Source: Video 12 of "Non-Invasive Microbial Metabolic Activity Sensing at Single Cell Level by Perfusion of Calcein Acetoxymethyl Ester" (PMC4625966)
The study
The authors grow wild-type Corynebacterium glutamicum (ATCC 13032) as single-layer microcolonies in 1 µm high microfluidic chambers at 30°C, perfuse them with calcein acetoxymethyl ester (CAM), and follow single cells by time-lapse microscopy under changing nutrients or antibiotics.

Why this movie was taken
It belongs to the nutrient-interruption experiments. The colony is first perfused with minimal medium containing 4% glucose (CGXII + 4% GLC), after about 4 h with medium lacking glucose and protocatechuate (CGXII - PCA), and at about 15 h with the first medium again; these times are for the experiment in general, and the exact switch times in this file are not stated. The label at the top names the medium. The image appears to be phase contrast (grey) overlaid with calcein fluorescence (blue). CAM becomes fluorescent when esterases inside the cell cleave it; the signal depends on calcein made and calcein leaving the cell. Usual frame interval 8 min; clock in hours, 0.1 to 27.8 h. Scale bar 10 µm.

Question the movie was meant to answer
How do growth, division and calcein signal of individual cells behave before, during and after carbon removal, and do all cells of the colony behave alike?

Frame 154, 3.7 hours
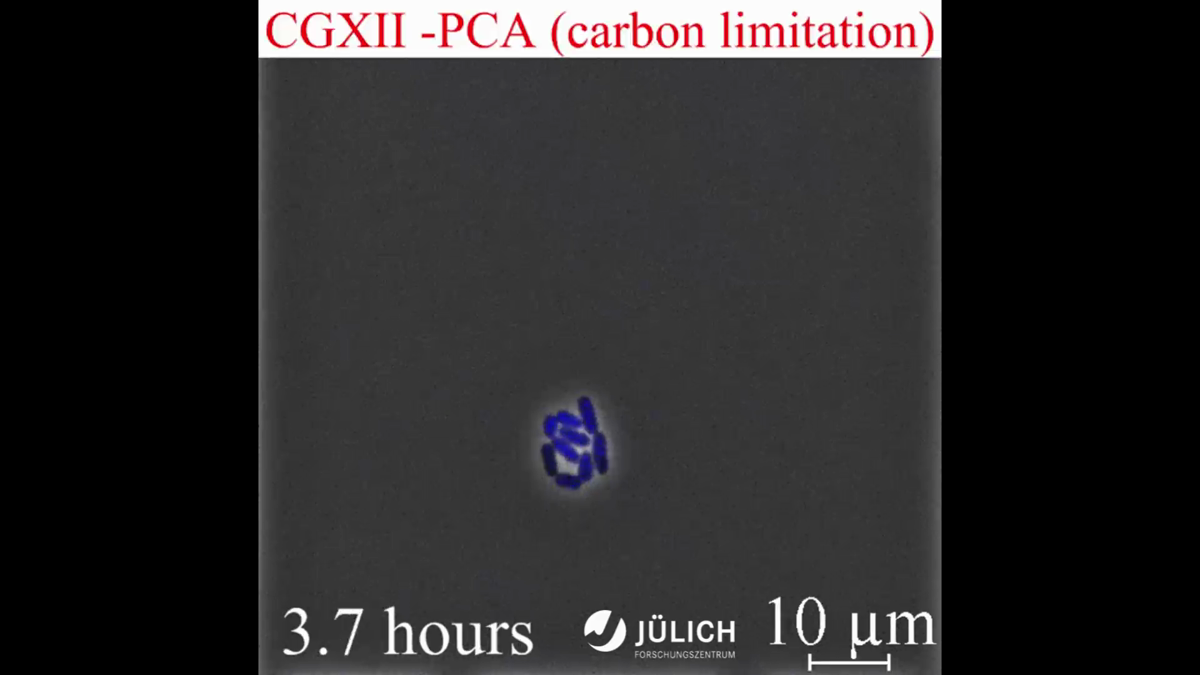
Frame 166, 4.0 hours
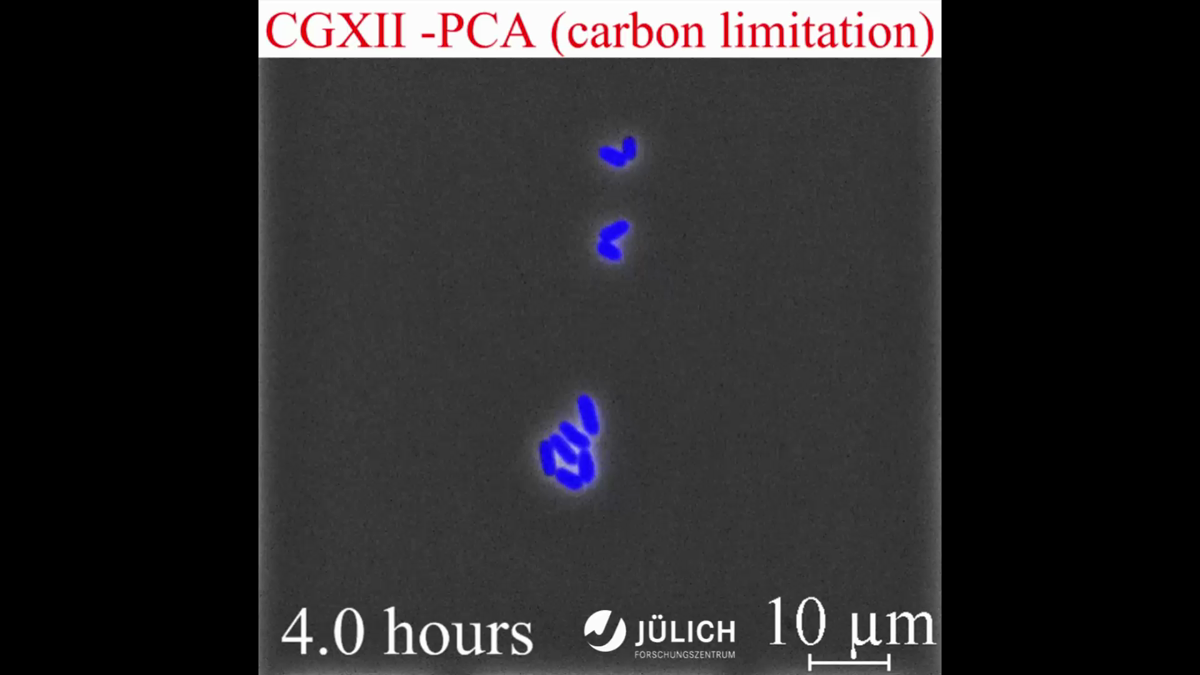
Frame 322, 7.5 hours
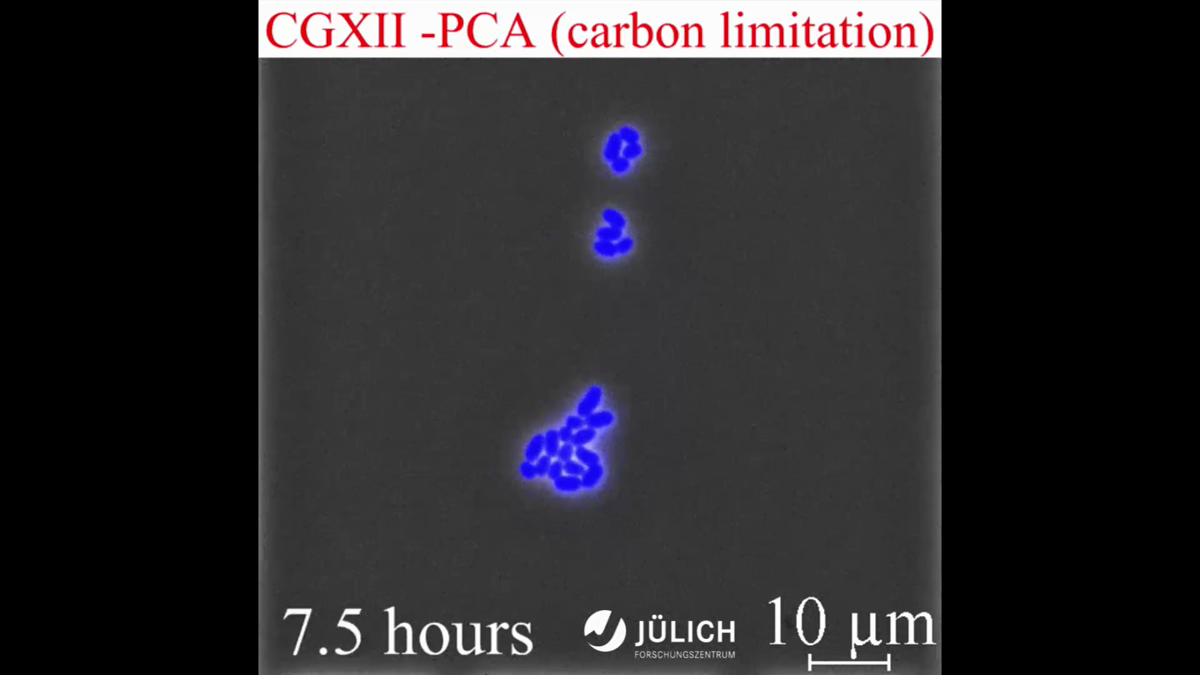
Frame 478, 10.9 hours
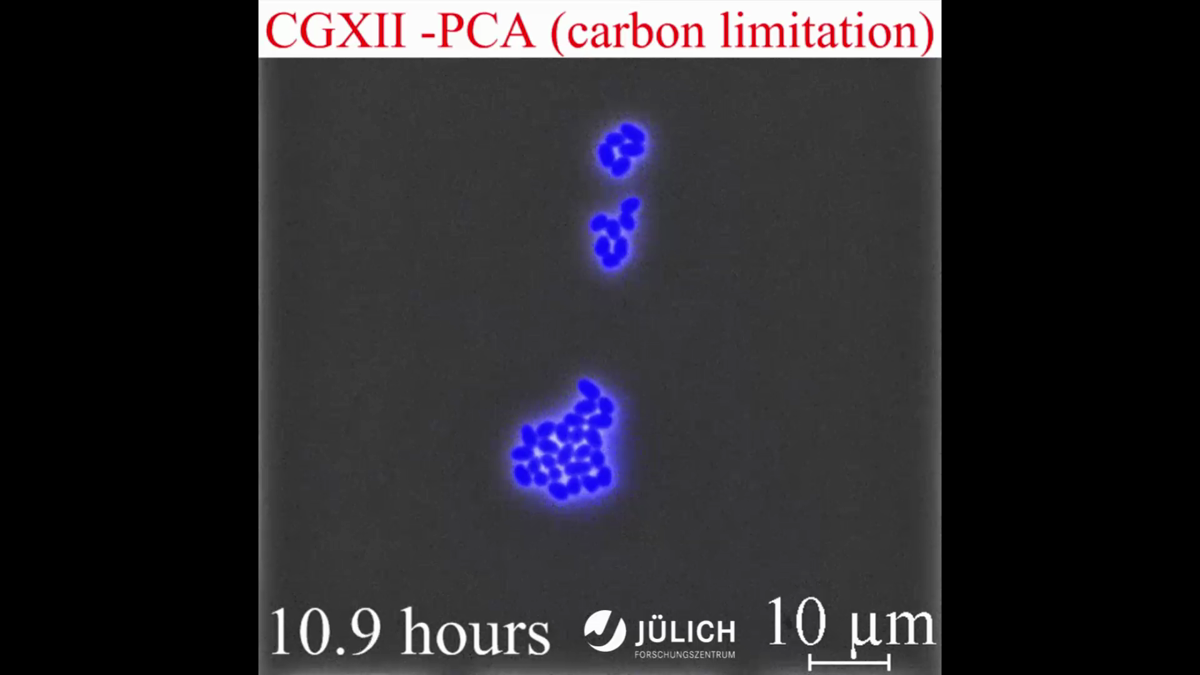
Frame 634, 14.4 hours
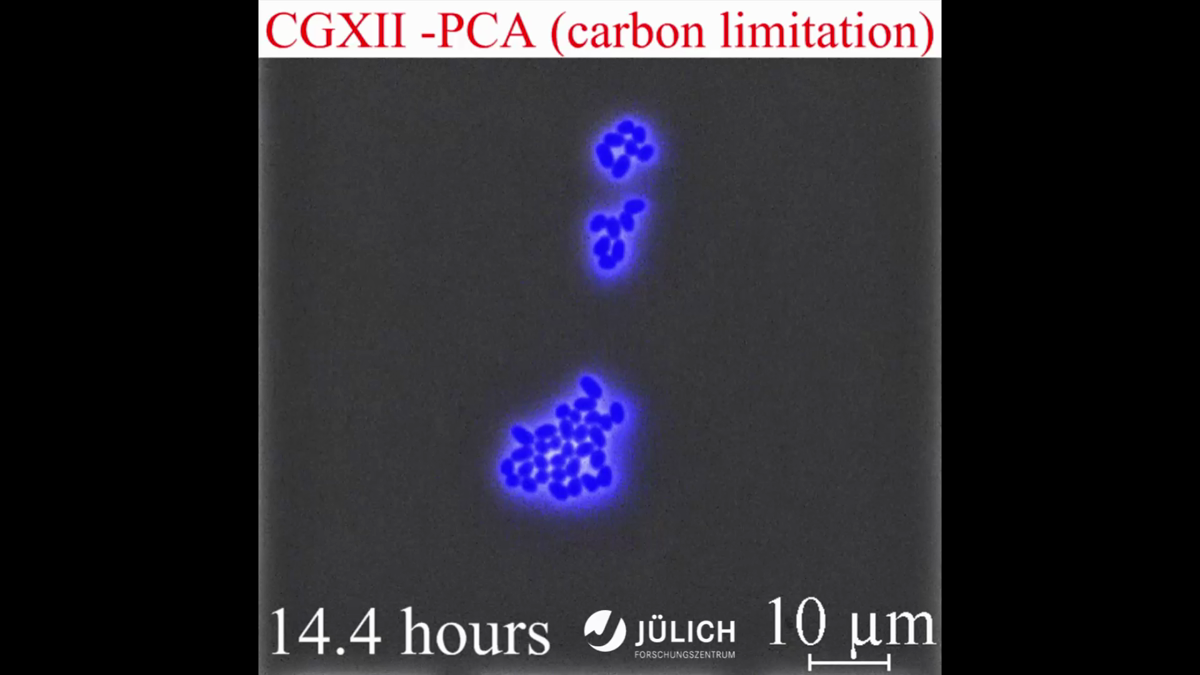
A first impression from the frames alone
Cells pause for almost an hour after carbon removal, then roughly double their area without supplied glucose or PCA, as in a diauxic shift. Seen: area is flat until about 4.9 h, then about doubles by 14.4 h, slowing after 10 h. Septa already under way cannot supply new area. A lag followed by renewed growth resembles a switch to a second carbon source. Established: hydrolysis of an acetoxymethyl ester releases acetate and formaldehyde, and this species can grow on acetate. Inference: the probe itself, its solvent, residual medium, stored polymers or recycled cell material could feed the cells. The amount of dye may be too small, and swelling could add area.

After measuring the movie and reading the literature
Cells pause, then double area, without supplied carbon
When sugar was removed, one bacterial colony stopped enlarging for a little over half an hour and a second slowed sharply, then both about doubled in area over ten hours; the paper already plots this dip and rebound, and its dye-dose figure argues against the dye as the food.

What fed this growth is untested: neither the paper nor its movies include a dye-free starvation, a labelled carbon source, or a dry-mass measurement. What follows separates what is seen from what is inferred.

A bacterium cut off from carbon may still divide, because divisions already begun can finish. New cell area needs enlargement. The first reader saw this colony pause after carbon removal and then double, and suggested a second food, perhaps the dye.

The observation holds. I measured area in the phase signal, which the calcein overlay barely disturbs. In this colony growth was 0.44 per hour on glucose, 0.015 from 3.95 to 4.6 h, 0.13 to 6.5 h, about 0.08 to 10 h, and near zero after 12 h. Area rose 1.9 to 2.2-fold. The measured pause is about 0.6 h. Cells were displaced at the switch, so the comparison starts after that; four isolated upper cells behave like the rest. Ten cells became about 42, shorter but not wider.

Dip, partial recovery and doubling occur in 2 of 2 carbon-removal movies, but a near stop in only 1 of 2: S11 slows to about 0.06 per hour. Neither control that kept glucose (0 of 2) pauses at that time. So carbon removal, not a mere switch of medium, goes with the pause. The accompanying fall in osmolarity is not excluded.

The paper already plots this. Fig 7D, the mean of ten colonies, falls to about 0.08 per hour, rises to about 0.16, then declines towards 0.04. The text mentions continued division into smaller cells and elsewhere stagnation, without discussing the rebound.

Fig 4 cuts two ways. Across five dye doses residual growth does not rise with dose: about 0.13-0.15 per hour at 12 uM and about 0.04 at 139 uM. That opposes feeding by the dye, as does my estimate that molar calcein would be left in the cells. But a rebound appears at only 2 of 5 doses, and not at 46 uM, the dose used in the movie. The regrowth is therefore variable. Fig 6A does not help, since glucose was present.

Stored glycogen, about 55 mg glucose equivalents per gram, can help but cannot double mass. The likeliest account is slow growth on a small, fading supply from residual medium, neighbours and stores, after a short readjustment; this is inference. E. coli in a similar chip stops and stays stopped. The feature is real, already in the figures, and its cause is open.

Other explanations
CAM as food (about 3-5%). For: its hydrolysis releases acetate, which this species uses. Against: Fig 4 runs carbon removal at five CAM doses, five chambers each; residual rates read by eye are about 0.13-0.15/h at 12 uM, 0.03-0.12 at 23, 0.04-0.05 at 46, about 0.15 early at 93 and about 0.04 at 139 uM: no rise with dose, although differences between channels are large and toxicity at high dose could hide some feeding. Stoichiometry (my estimate from general values, not measured): a doubling needs over 10 mol carbon per litre of cell volume, each CAM yields about 12 ester carbons and leaves a calcein that the authors say is retained, so molar calcein would be needed. Solvent (about 5%): if dosed with CAM, the same dose argument applies; I found no solvent stated in the passages read. Stored glycogen alone (about 5%; a likely contributor): 55 mg glucose equivalents per g dry weight on glucose (PMC3755335) is far short of a mass doubling. Volume gain without mass gain (about 20%): for, stores could be spent while cells enlarge, and dry mass is unmeasured; against, width does not increase. Osmotic or handling cause of the pause only (about 20%): removing 4% glucose lowers osmolarity by about 0.2 Osm (calculated) and cells were displaced in S12; S5 and S6 exclude a mere medium switch but not the osmotic step. Segmentation artefact (under 3%): three thresholds and isolated cells agree; interior cells in the halo are if anything under-measured.

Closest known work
PMC4625966 (source, opened): same experiment; Fig 7D plots the same dip, rebound and decay. Left as new: only the finer timing of the pause in one colony and the width check. PMC13639054 (passages opened): single E. coli cells in a microfluidic chip stop elongating at once on loss of carbon, stay arrested, and divide reductively; here cells also divide smaller but resume some growth. PMC3755335 (passages opened): C. glutamicum holds glycogen on glucose as a carbon capacitor; supports a contribution, too small to double mass. PMC6217170 and PMC10854032 (search results only): starved E. coli under glucose pulses, and dynamic microfluidic cultivation; not compared. No paper on acetoxymethyl dye feeding starved bacteria was found in one search.

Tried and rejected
Calcein glow inflating area: rejected, measured in red with stable levels. Jump at 3.7-3.9 h: cell displacement, avoided by starting at 4.03 h. Mere medium switch: S5 and S6 do not pause, though both slow later (S5 to 0.28/h and S6 to 0.21/h at 5.1-6.5 h). Swelling by widening: width flat or falling. A first multi-movie run used wrong crop boxes and was discarded. Probe as food: opposed by Fig 4. Against my own reading: S11 did not fully stop; Fig 4 at 46 uM shows no rebound; Fig 4 doses do not order, so channel-to-channel variation is large. Searches found no closer C. glutamicum case.

